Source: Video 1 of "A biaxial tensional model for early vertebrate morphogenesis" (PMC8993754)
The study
The authors propose a simple mechanical model of how the vertebrate body and head take shape, based on tension along circular and radial lines in the early embryo. They combine computer simulations with time-lapse films of living chicken embryos, which start as a flat disc of tissue (the blastodisc).

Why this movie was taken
It is part of the basic description of the living embryo, to compare with the model. It is a time-lapse of an early stage of chicken neurulation, the period when the neural tube forms, seen under a microscope at 4X magnification. It is a single greyscale panel. No genetic change, drug treatment or fluorescent marker is mentioned, so brightness should not be read as a molecular signal. The file has 142 frames; the frame interval, total duration and scale bar are not given, and no clock is printed. The orientation of the embryo is not stated for this movie.

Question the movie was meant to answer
How does the embryonic tissue move and change shape during early neurulation, particularly in the future head region?

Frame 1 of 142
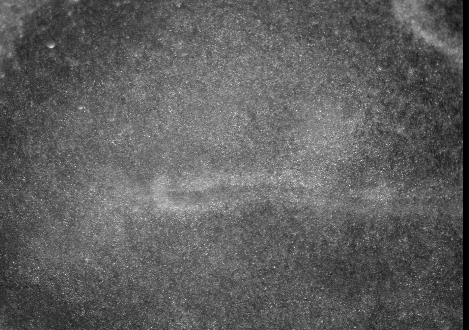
The chick embryo at this stage is a flat, living disc. An upper sheet, the epiblast, includes the future neural plate and surface ectoderm, with mesoderm and endoderm spread beneath it. In chick embryos generally, cells move in through the primitive streak while Hensen's node at its front end regresses tailward, laying down notochord. The neural plate ahead of the node narrows and lengthens as its cells intercalate, then bends and lifts into folds, with help from apical actomyosin contraction and the flanking tissue. The film asks how such movements turn a sheet into a head, and whether they fit the authors' idea of tension along circular and radial lines.

Here the disc already has a body axis but no raised head or closed neural tube. Two low ridges flank a shallow groove and join in a rounded end, while the axis continues as a fainter band the other way. With no label and contrast coming from tissue thickness and relief, I read the rounded end as probably anterior: either the node capping the primitive groove, or the first neural folds meeting at the front. The broad, nearly featureless tissue ahead and to the sides is still largely flat; later motion should separate these readings.

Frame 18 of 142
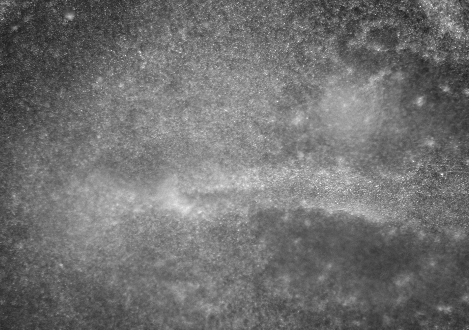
The midline is drawing together while the sheets beside it are pulled into relief. The open, rounded end of the groove closes down gradually to a compact, thick tip, and the groove behind it narrows to a slit as its two ridges converge. Cell crowding toward the midline, perhaps with apical constriction along the groove, could produce this. The axis is already starting to lengthen: the tip creeps away from the open tissue while the tissue farther ahead creeps the opposite way, so the gap between the tip and a midline patch just in front of it widens by roughly a third. Opposite motions of this kind cannot be drift of the whole field.

Behind the tip, the axial band broadens and gains a sharp edge against a darker flank. Coarse clumps emerge in the flanking tissue, probably endodermal or yolky cells in a deeper layer, though a focus shift may exaggerate them. Thicker axial tissue standing above thinner flanks would fit this contrast. Ahead of the tip, a diffuse wedge has become more distinct, possibly early head process or thickening neural plate. That favours the node-and-primitive-groove reading, but head folds remain possible.

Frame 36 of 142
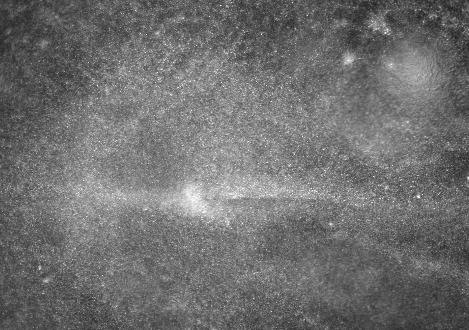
The tip is now behaving like Hensen's node. It compacts into a dense knot and moves tailward along the groove about twice as far as the midline tissue just ahead of it, while the diffuse patch farther ahead slips slightly headward. The tissue between them draws out into a narrow midline band, as expected if a regressing node is laying down head process, the first notochord. This strengthens the node-and-primitive-groove reading, because drift of the field would carry all these parts the same way. Behind the node the groove becomes a longer, finer slit, probably as cells crowd toward the midline and the streak stretches.

I would correct my earlier reading of the sharp axial edge as thick tissue standing above its flanks: paired edges diverge tailward and sharpen, then largely fade, so they were transient, perhaps a buckle or a deeper layer passing through focus. A finely wrinkled dome in the flank moves outward and tailward farther than the node does, so its layer moves differently from the axis. It could be fluid or yolk lifting a thin sheet. No neural folds are evident yet.

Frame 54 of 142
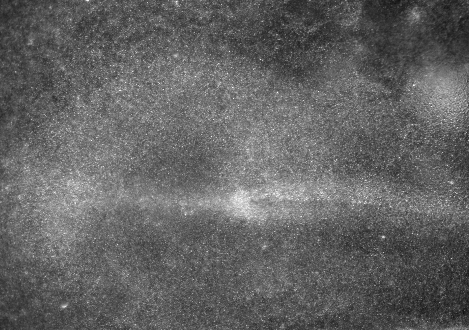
The embryo is lengthening along its axis in both directions. Hensen's node now moves tailward more than twice as fast as before, while the diffuse thickening ahead of it creeps headward and spreads into a broad arc across the midline. The distance from node to anterior tissue grows by roughly half, and a thin band linking them lengthens, probably head process left behind the regressing node. A speck beside the streak moves tailward about as far as the node, so surrounding tissue is carried along with it.

The broad sheet is not yet narrowing in exchange. Level with the future head its two flanks keep their distance, and farther tailward they spread apart by about a tenth or more. That looks more like a sheet being stretched lengthwise, or expanding, than convergent extension of the whole plate; convergence could still be confined to the midline band.

The arc is probably the thickening anterior neural plate, perhaps an early head fold, but no free fold edge shows yet. The node also looks less compact and the groove softer, although focus may contribute.

In the flanks, paired curved rims sharpen, shift outward and fade again, suggesting recurrent buckling or fluid lifting a thin layer. The wrinkled dome moves tailward and slightly inward while nearby clumps move outward, so they probably belong to different layers.

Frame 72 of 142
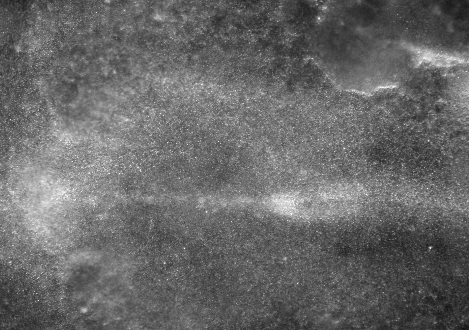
The axis keeps lengthening, and the plate now begins to narrow. Node and anterior thickening separate by about another third, while tissue in the two flanks, which had been holding or spreading, turns inward: at head level the flanks approach each other by about an eighth, and hardly at all level with the node. Lengthening plus narrowing is what convergent extension predicts, though pull from outside the plate could do the same.

The stretch is spread along the midline rather than confined to the node. A small mark beside the head process moves tailward at roughly half the node's pace, so tissue already laid down ahead of the node is elongating too. The speck beside the streak again keeps pace with the node. Tissue in the outer flanks beside the head runs the other way, headward, so the two sides of the disc turn in opposite whorls about the tailward-moving axis. The head process narrows to a fine line, and the node draws out along it.

The anterior thickening becomes more compact and better defined, most clearly late in the interval, and hollows emerge on either side of it. This may be early head-fold relief, or fluid pockets in deeper layers; there is still no clear free fold edge.

In the tail-side flank, a smooth gap with a bright, scalloped rim opens fairly abruptly and extends toward the midline. A thin sheet has probably torn or peeled back, which would fit tension but does not measure it.

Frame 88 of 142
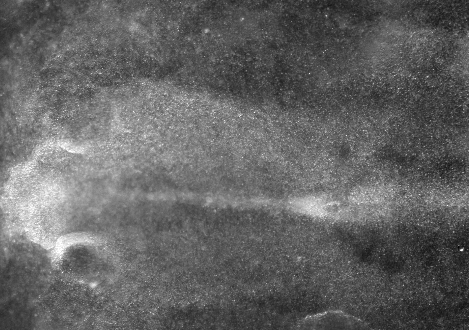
The front of the embryo is now rising into relief, probably as the head fold forms. The anterior thickening condenses into a crescent across the midline with a crisp outer edge, most clearly late in the interval. The hollow on one side deepens under a curved lip, while a shorter ridge sharpens on the other side. Buckling of the thickened neural plate against thinner tissue ahead could produce this, though the lateral hollow may still be a fluid pocket in a deeper layer.

A broad, shield-like field tapers from the head toward the node, its edge clearest on one flank; this is probably the neural plate. Tissue on its two sides keeps moving inward, closing the distance by roughly a sixth beside the head and about a tenth nearer the node, and the flanks beside the head also keep sliding headward. Its midline head process lengthens meanwhile, as node and crescent separate by roughly another seventh, and the speck beside the streak still keeps pace with the node. Narrowing and lengthening therefore run together while the head fold rises.

I would weaken my earlier tear reading: the flank gap fades almost in place, without its edges visibly closing. A layer settling or leaving focus fits better, and refocusing may also sharpen the head relief, although the hollow's lip strengthened beforehand.

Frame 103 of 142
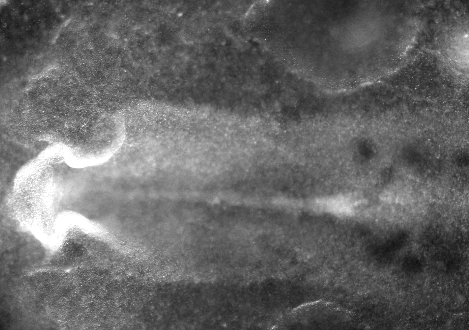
The future head is folding up from the flat sheet. The anterior crescent compacts along the axis while the lips on both sides lengthen and curve. These lips draw toward the midline, nearly halving the gap between them and leaving a waist behind the crescent. Because the lips match on both sides and run on into the plate margins, they are most likely the neural folds of the head rather than isolated fluid pockets. Each fold bends sharply where crescent turns into lip. The authors' legend for this film points to kinks of this kind and links them to the boundary of the future eye territory; in related films from the same author, the eye territory first appears as a bump held between kinks in the neural fold (PMC9674774). The film itself shows the kinks but not what the tissue becomes. The hollows beside the head could be the subcephalic space or early coelom.

The neural-plate field narrows by roughly a fifth as crescent and node separate by about another tenth, fitting convergent extension. The node moves tailward about four times as far as the mark beside the head process, so midline stretch continues.

In one flank, a large round blister sharpens and its rim advances toward the axis, probably fluid lifting a thin layer. No neural tube closure is visible yet.

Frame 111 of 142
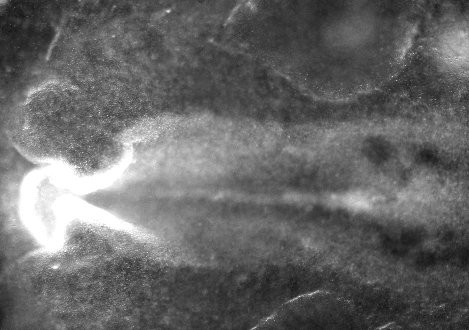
The two sides of the head are drawing shut toward the midline. The lips converge steadily until they appear to meet just behind the crescent, leaving a rounded loop with a dimmer centre in front and a V opening tailward. Both arms of the V run straight into the margins of the neural plate, which is how neural folds meeting should look. The rim of the foregut is less likely: in the authors' film of another embryo seen from beneath, that rim is a single smooth arch across the midline, while the neural folds behind it close in a V like this one. In chick, the folds first touch at the future midbrain, at stage HH8 (PMC13680966), so the loop would be the still-open front end. The saturated signal would hide any seam, so this is contact in projection, not proven fusion.

Folding also spreads tailward along the plate edges, as one lip lengthens and the other gains a grainy shelf at its end. The plate narrows by roughly a tenth, so inward movement reaches beyond the head. The hollow beside the head becomes a rounded pocket and the blisters in both flanks edge inward, fitting flank tissue or fluid moving medially, though they need not drive it.

The node still moves tailward, but the crescent now shifts tailward too, toward the mark beside the head process, probably as the front rolls under.

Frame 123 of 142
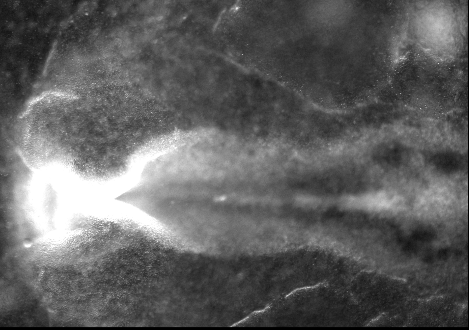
The embryo is now zipping its anterior folds together from head to tail. The V where the lips meet advances at a steady pace toward the nearly stationary mark beside the head process, so a short contact becomes a longer midline strip. Each lip still runs into the margin of the neural plate, which supports neural folds meeting; in live chick embryos the cranial folds zip both headward and tailward from their first contact (PMC13680966). Saturation still prevents proof of fusion.

The loop in front narrows along the axis into a transverse slit because its front rim moves tailward while its rear edge stays almost where it was. That fits the front wall being pressed back or tucked under better than headward zipping from the contact point.

Farther back, the plate narrows by roughly a sixth and its edges sharpen toward the node, so elevation is probably spreading tailward. Flank rims on both sides also move inward, fitting medial pull or push. The node, with dark patches near it, keeps moving tailward, stretching the midline behind the mark by about a seventh. Convergence, elongation and closure are thus happening together.

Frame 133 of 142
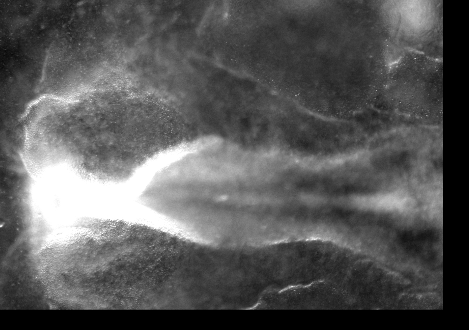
The embryo keeps closing its anterior folds tailward, and the neural plate behind is narrowing into a better-defined trough. The V where the lips meet cuts its distance to the midline mark by about a fifth, while the slit-like loop in front shrinks and vanishes. The loop has probably shut or been tucked under, but saturation could also hide a remaining opening.

The plate margins sharpen farther back and draw in on both sides, narrowing the plate by roughly a seventh near the mark and somewhat more behind it, leaving a waist before it flares around the node. Matching flanks make rising neural folds likely, driven perhaps by convergent extension and medial push from surface ectoderm. One caution concerns stage: chick neural folds first touch at HH8 (PMC13680966), when somites should be present, and I see none clearly. They may be out of view or poorly contrasted here, so this leaves some doubt about timing more than about the folds themselves.

The node still edges tailward, more slowly than before, and the nearer flank rims shift inward. A blister rim in the tail-side flank sharpens but moves slightly outward, so flank motion isn't uniform.

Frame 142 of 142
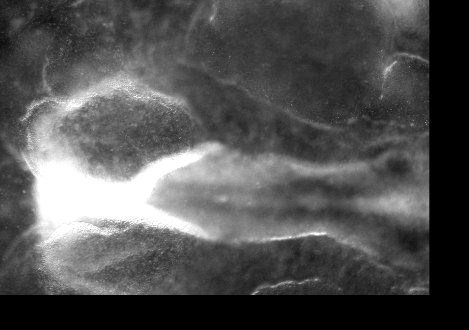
The embryo is still closing its anterior folds, but more slowly: the V between the lips covers only about a tenth of its remaining distance to the midline mark, half the previous advance or less. One lip also curves inward more than the other, blunting the V. Narrowing behind it keeps nearly its earlier pace. The plate thins by about a tenth near the mark and by a tenth to a seventh farther back, where both margins keep sharpening, which fits rising neural folds. Lengthening, by contrast, is running down: the node creeps tailward only slightly, far less than earlier, although much of the streak now lies out of view.

The front edge edges tailward as a firm rim closes around the pocket beside the head and creases deepen on the other side, probably as the head is undercut and flank layers buckle under medial pull.

Over the movie the order is stretch first, then narrowing, then folding and closure, with long overlaps. That is broadly compatible with the authors' tension idea, though motion alone measures no force. The midline strip is most likely apposed neural folds of the head; whether they have fused remains unresolved.

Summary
Gastrulation and head folding overlap in this chick embryo: the node regresses and the midline elongates, then the flat plate narrows and bends into folds. Only frame numbers give timing. At frame 1 the sheet has a shallow groove with a rounded end, which compacts by frame 36 into what is probably Hensen's node. Node and anterior tissue move apart from the start, fastest between frames 36 and 72, linked by a thin midline band, probably head process. Until about frame 54 the flanks hold their distance or spread; after that they turn inward, first beside the head and later nearer the node, so lengthening precedes broad convergence. By frame 88 the front stands up as a crescent with lateral lips, probably head fold and neural folds, and by frame 103 a kink marks each fold. By frame 111 the lips meet in projection. Through frames 123 and 142 their V-shaped junction advances tailward and slows, the loop in front disappears from view, and the plate behind narrows between sharpening margins. Flank sheets buckle and blister throughout. Tension may couple these movements, but active cell behaviours and fluid pressure remain alternatives.

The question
The movie answers this partly. It shows the tissue lengthening along the midline (frames 1, 54 and 88), then narrowing across it (from just after frame 54 to frame 142). While the axis moves tailward, the outer flanks beside the head slide headward and inward (frames 54–103), giving opposite whorls on the two sides. The future head rises as a transverse crescent and lateral lips (frame 88), which kink, draw together and close from head to tail (frames 103–142). The authors link these kinks to the future eye territory; the film shows the kinks, not the fate. The lips are most likely neural folds: they run into the plate margins, and in the authors' film from beneath the foregut rim is a separate smooth arch. Changing separations and widths are more reliable than absolute motion, because the frame itself has been shifted, plainly at frame 142. Saturation hides any seam, so fusion is not shown. The movements are compatible with biaxial tension but measure no force.

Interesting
1. The midline stretches unevenly: a mark beside the head process moves more slowly than the node, and the distance between them grows more than sixfold over the movie. Tissue already laid down therefore probably keeps extending. I am confident of the stretch but not its cause; tracking labelled cells could separate intercalation, division and passive pulling.

2. Stretch comes before narrowing. Lengthwise extension is under way while the flanks hold or spread, and convergence starts only after about frame 54. A pull along the axis followed by contraction around it would fit, as would a timed change in cell behaviour. The order is fairly certain; which layer each surface texture belongs to is not. Laser cuts along and across the plate before and after the switch would test it.

3. The V slows by frame 142 while the plate behind continues narrowing, and its lips become unequal. Closure and convergence may therefore be partly independent. The slowing is moderately certain, though tilt or saturation could contribute. In live chick embryos tailward zipping of the head folds pauses in the hindbrain (PMC13680966); whether this is that pause is a guess. Unsaturated imaging with neural markers would show whether the folds have fused.

4. Flank rims and blisters appear, fade and often move inward, and a large rounded pocket lies beside the head on one side at frame 142. They may be fluid-filled spaces, perhaps early coelom, that push or are pulled. This is a guess. Optical sections would identify the layers; puncturing a pocket while tracking the plate would test its mechanical role.

